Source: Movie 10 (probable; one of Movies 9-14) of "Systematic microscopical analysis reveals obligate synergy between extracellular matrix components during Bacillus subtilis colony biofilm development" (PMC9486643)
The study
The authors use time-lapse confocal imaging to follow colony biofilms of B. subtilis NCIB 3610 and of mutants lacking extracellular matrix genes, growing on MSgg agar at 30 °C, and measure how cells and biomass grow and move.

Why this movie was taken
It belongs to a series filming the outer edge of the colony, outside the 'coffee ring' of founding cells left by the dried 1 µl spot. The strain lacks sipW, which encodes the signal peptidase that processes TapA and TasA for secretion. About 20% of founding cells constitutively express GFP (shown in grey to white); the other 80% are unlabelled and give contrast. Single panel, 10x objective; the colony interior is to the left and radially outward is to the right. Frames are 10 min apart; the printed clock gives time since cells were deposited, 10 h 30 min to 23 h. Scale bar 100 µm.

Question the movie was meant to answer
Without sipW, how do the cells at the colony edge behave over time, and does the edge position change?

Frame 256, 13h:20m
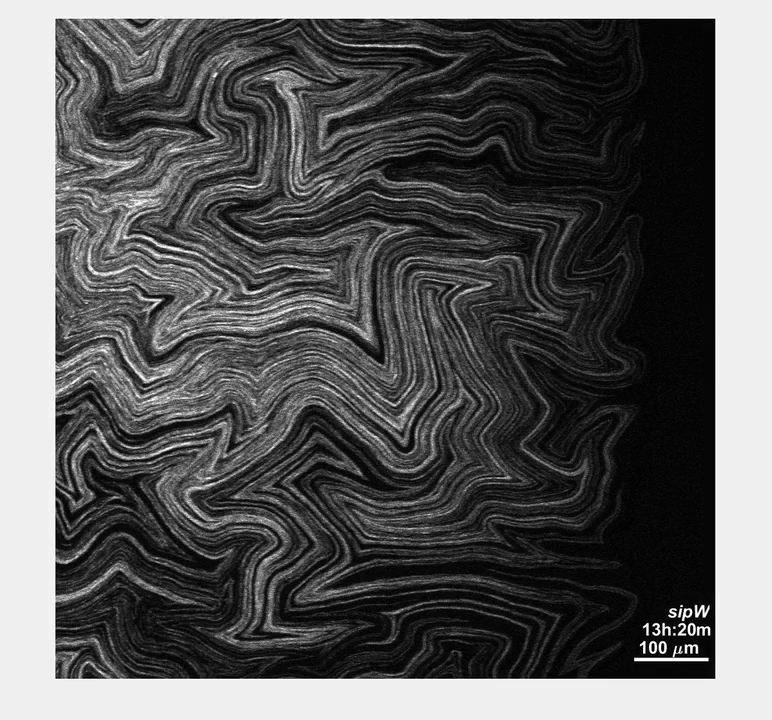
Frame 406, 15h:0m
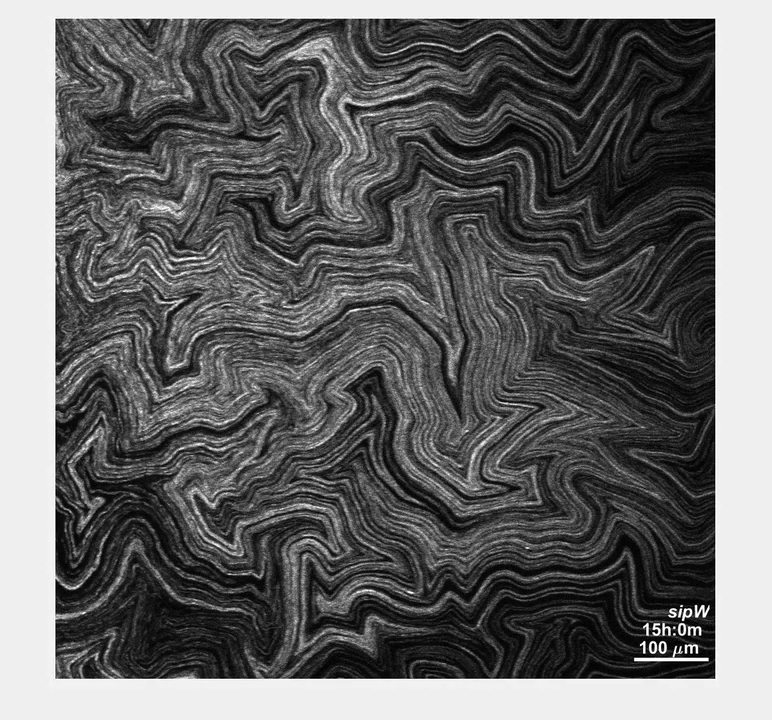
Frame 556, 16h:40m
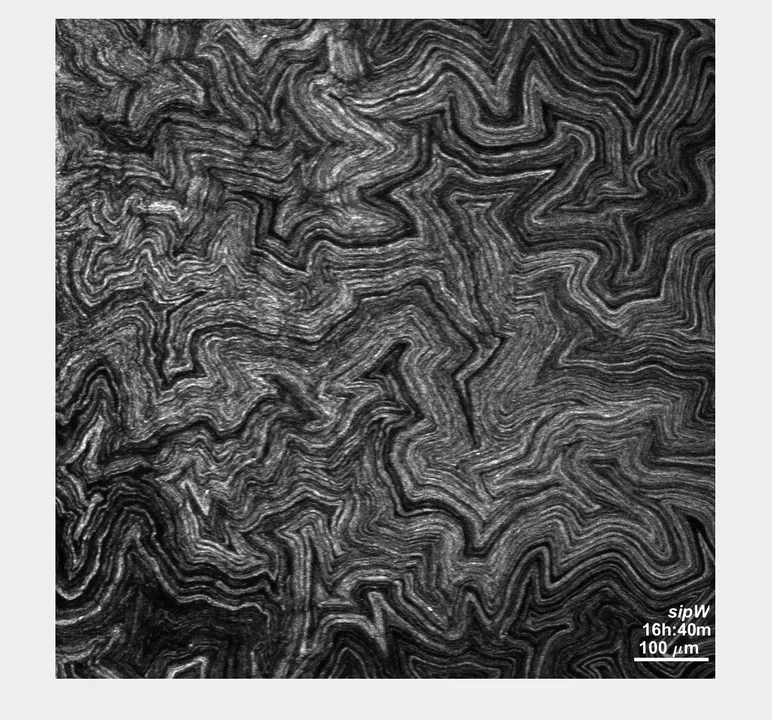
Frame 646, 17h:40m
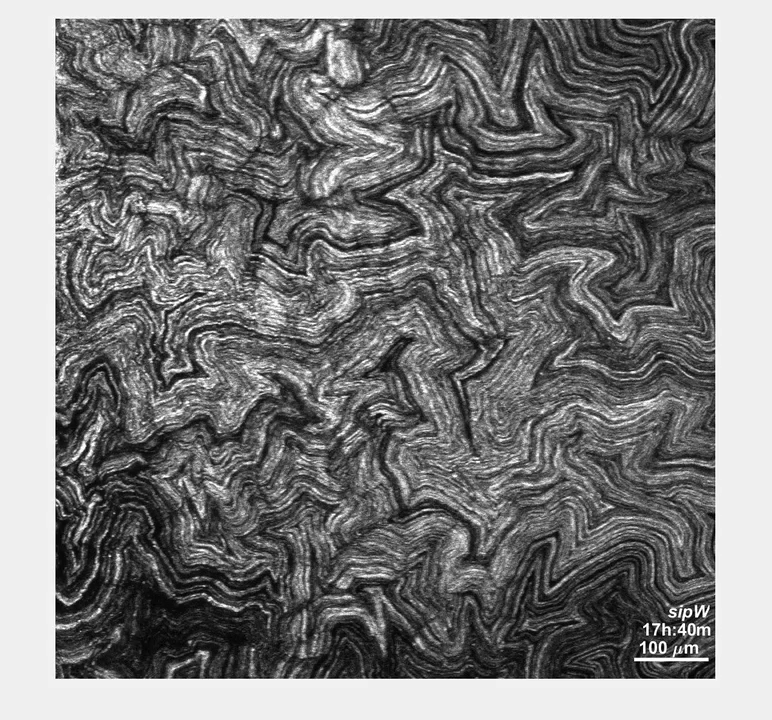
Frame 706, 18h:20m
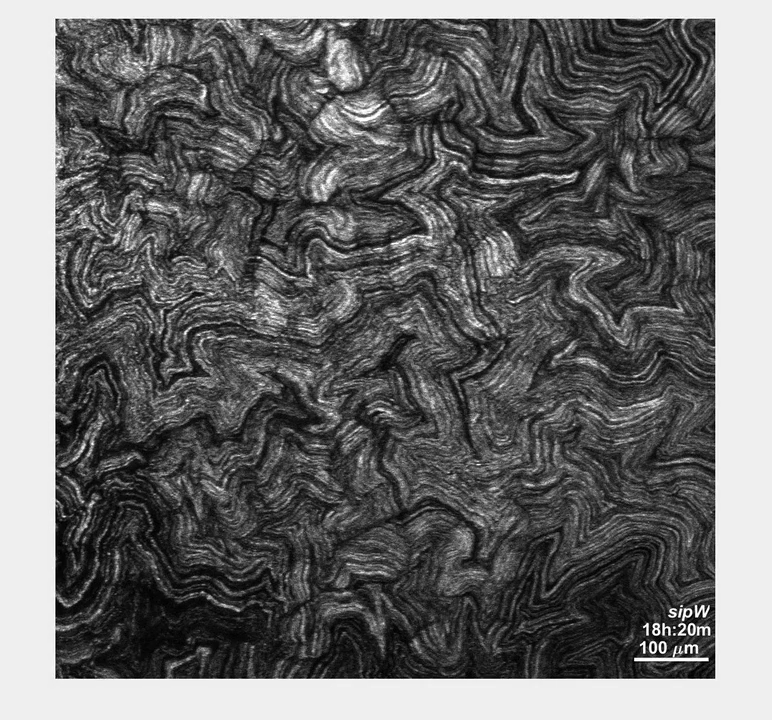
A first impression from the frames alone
One hairpin becomes a zigzag and then a row of rounded bundles: the stacking site is inherited from early fold geometry. Frames show a straight, bright hairpin at 13h20 that is wavy by 15h, a sharp zigzag by about 16h, and then breaks up into a row of rounded bundles, including the bowl of nested arcs, by 18-20h. Inference: chains aligned parallel to the edge are compressed along their length, exhaust in-plane buckling and then bulge out of plane, so the founding chain layout may predict where layers form hours later. The notes describe the stages but do not test orientation as the cause.

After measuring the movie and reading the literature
Straight hairpin folds, then mixed strands pile up
In one bacterial colony lacking sipW, one straight bundle of cell chains lying parallel to the edge lengthens, crumples into a zigzag and is replaced by a row of rounded bundles, but one of three bundles traced back is partly made of neighbouring outward-pointing chains, and early chain direction only weakly predicts where such bundles form.

First, what could not be tested: height, stress, and whether edge-parallel strands form blocks earlier. The movie is a maximum projection, blocks were picked by eye, and there is one movie per strain.

One bright hairpin of cell chains, parallel to the colony edge, really does crumple. Points carried along it show it straight at 14h, wavy at 14h40, a zigzag by 15h20-16h and a row of rounded bundles by 18h. Contour grew from 132 to 253 px by 16h40 and 322 px by 20h30, while end-to-end distance stalled at about 195-200 px. The bundle was not shortened; it outgrew its span.

The hairpin does not supply the whole row. Of three blocks traced back, one is clearly mixed: 5 of 5 points on the bowl's nested arcs come from radial strands in the notch outside the hairpin, by two trackers agreeing within about 4 px. Its other half and the lower block draw on the two sides of the hairpin, the top block on strands around its head. This partly meets the reader's own refutation condition.

The causal idea is only weakly supported. Between 14h and 16h40 the sheet stretches radially (1.23) and narrows parallel to the edge (0.90), yet chains lengthen alike whichever way they point (1.64 radial, 1.73 edge-parallel), with no edge-parallel deficit in tapA or tasA. Later block sites lost no projected area relative to background (1.05, 1.08 vs 1.07). Traced-back blocks were mainly edge-parallel in 4 of 12 at 13h20 (no detectable bias), 6 of 12 at 14h and 8 of 12 at 15h20, against 28%, 32% and 41% of background; p values run from 0.31 down to 0.02, uncorrected, and the second, overlapping set of 16 is similar. At 14h, 5 of 12 and 4 of 16 origins were nearly radial. Closeness to -1/2 defects does about as well (24 vs 36 px, p=0.03, in one set; p=0.18 in the other).

In tasA, one small block formed on a strand edge-parallel from 16h20 but not at 14h40 or 15h30. In tapA, zigzags persisted to 23h with no similar block seen. No genetic conclusion follows.

The source paper already describes crowded wild-type chains bundling, twisting and rising, and says mutants form fewer such structures, citing a sipW still at about 14 h (picture not viewed), before these blocks. PMC6533293 showed buckling, folding and lift-off near -1/2 defects. What is left is one detailed live case of a known process, plus an unproven orientation bias.

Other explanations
(1) Edge-parallel orientation decides the site (about 20% as a modest bias, 5% as main cause). Counts of blocks with sin2>0.5: chosen at 18h40, 4 of 12 at 13h20 (background 28%), 6 of 12 at 14h (32%), 7 of 12 at 14h40 (36%), 8 of 12 at 15h20 (41%); chosen at 20h30, 7 of 16, 8 of 16, 9 of 16, 8 of 16 at the same times. Mean sin2 p values: 13h20 0.31 and 0.15; 14h 0.15 and 0.04; 14h40 about 0.05 and 0.055; 15h20 0.02 and 0.06 (block-shift null for the later three). Without the hairpin blocks: 0.16/0.05, 0.05/0.05, 0.03/0.07. No correction for the many tests; the blocks overlap between sets and were hand-picked after I had seen the movie. Against: at 14h, 5 of 12 and 4 of 16 origins were nearly radial (sin2 0.2 or less), including the bowl arcs. In the outer third of the field edge-parallel strands did lengthen less (1.99 vs 2.20), which favours this rival; in the middle third they lengthened more (1.78 vs 1.72).
(2) Lift-off at -1/2 defects, as in PMC6533293 (about 30% as a contributor). Distance of block origins vs background: 37 vs 41 px at 14h (p=0.27 and 0.28), 24 and 31 vs 36 at 14h40 (p=0.03 and 0.18), 23 and 24 vs 33 at 15h20 (p=0.06 and 0.06). No link to +1/2 defects in any of 6 comparisons (p=0.29-0.92).
(3) Chains shortened along their length before lifting: not supported; block origins 1.18 and 1.26 vs 1.18 background along, 0.86 vs 0.91 across (untested statistically), 14h40-15h20.
(4) Brightness scaling, focus or drift: about 3% for the fold sequence. Whether a rounded bundle is raised, rather than in the same layer, is not settled by a projection.

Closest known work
PMC6533293 (Yaman et al. 2019; opened) is nearest: growing chains of B. subtilis buckle locally, fold in sequence, form kink bands and defects, and show vertical lift-off near -1/2 defects in simulation and late SEM. Same: growth-driven buckling, kinks, then vertical structures at sites linked to folds. Different: strain 168 at 21 C, no live tracing of a pile's source strands, and sites attributed to defects rather than edge-parallel chains. PMC9486643 (source; opened): bundling, twisting and rising of crowded wild-type chains. PMC4403855 (van Gogh bundles; opening in search only): chain loops at the edge, not stacking. Left as new: one live trace in sipW showing a pile built from strands of different early direction, and a weak, uncorrected orientation bias. Four relevant searches showed no paper on chain orientation predicting stacking; this is a limited search.

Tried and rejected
Stretch by orientation, by thirds of the field and two gauge lengths: no general shortening of edge-parallel chains. Orientation at 13h20 as predictor: none detected. +1/2 defects as sites: none. Area deficit at later block sites: none. The defect detector passed synthetic +1/2 and -1/2 controls. The loop error in a check is not independent evidence because it inverts the same flow; I relied on a second tracker. Not run: blind or automatic block detection, earliness of blocks by orientation (the reader's proposed test), orientation bias across tapA and tasA blocks, wild type. No tool calls remain.

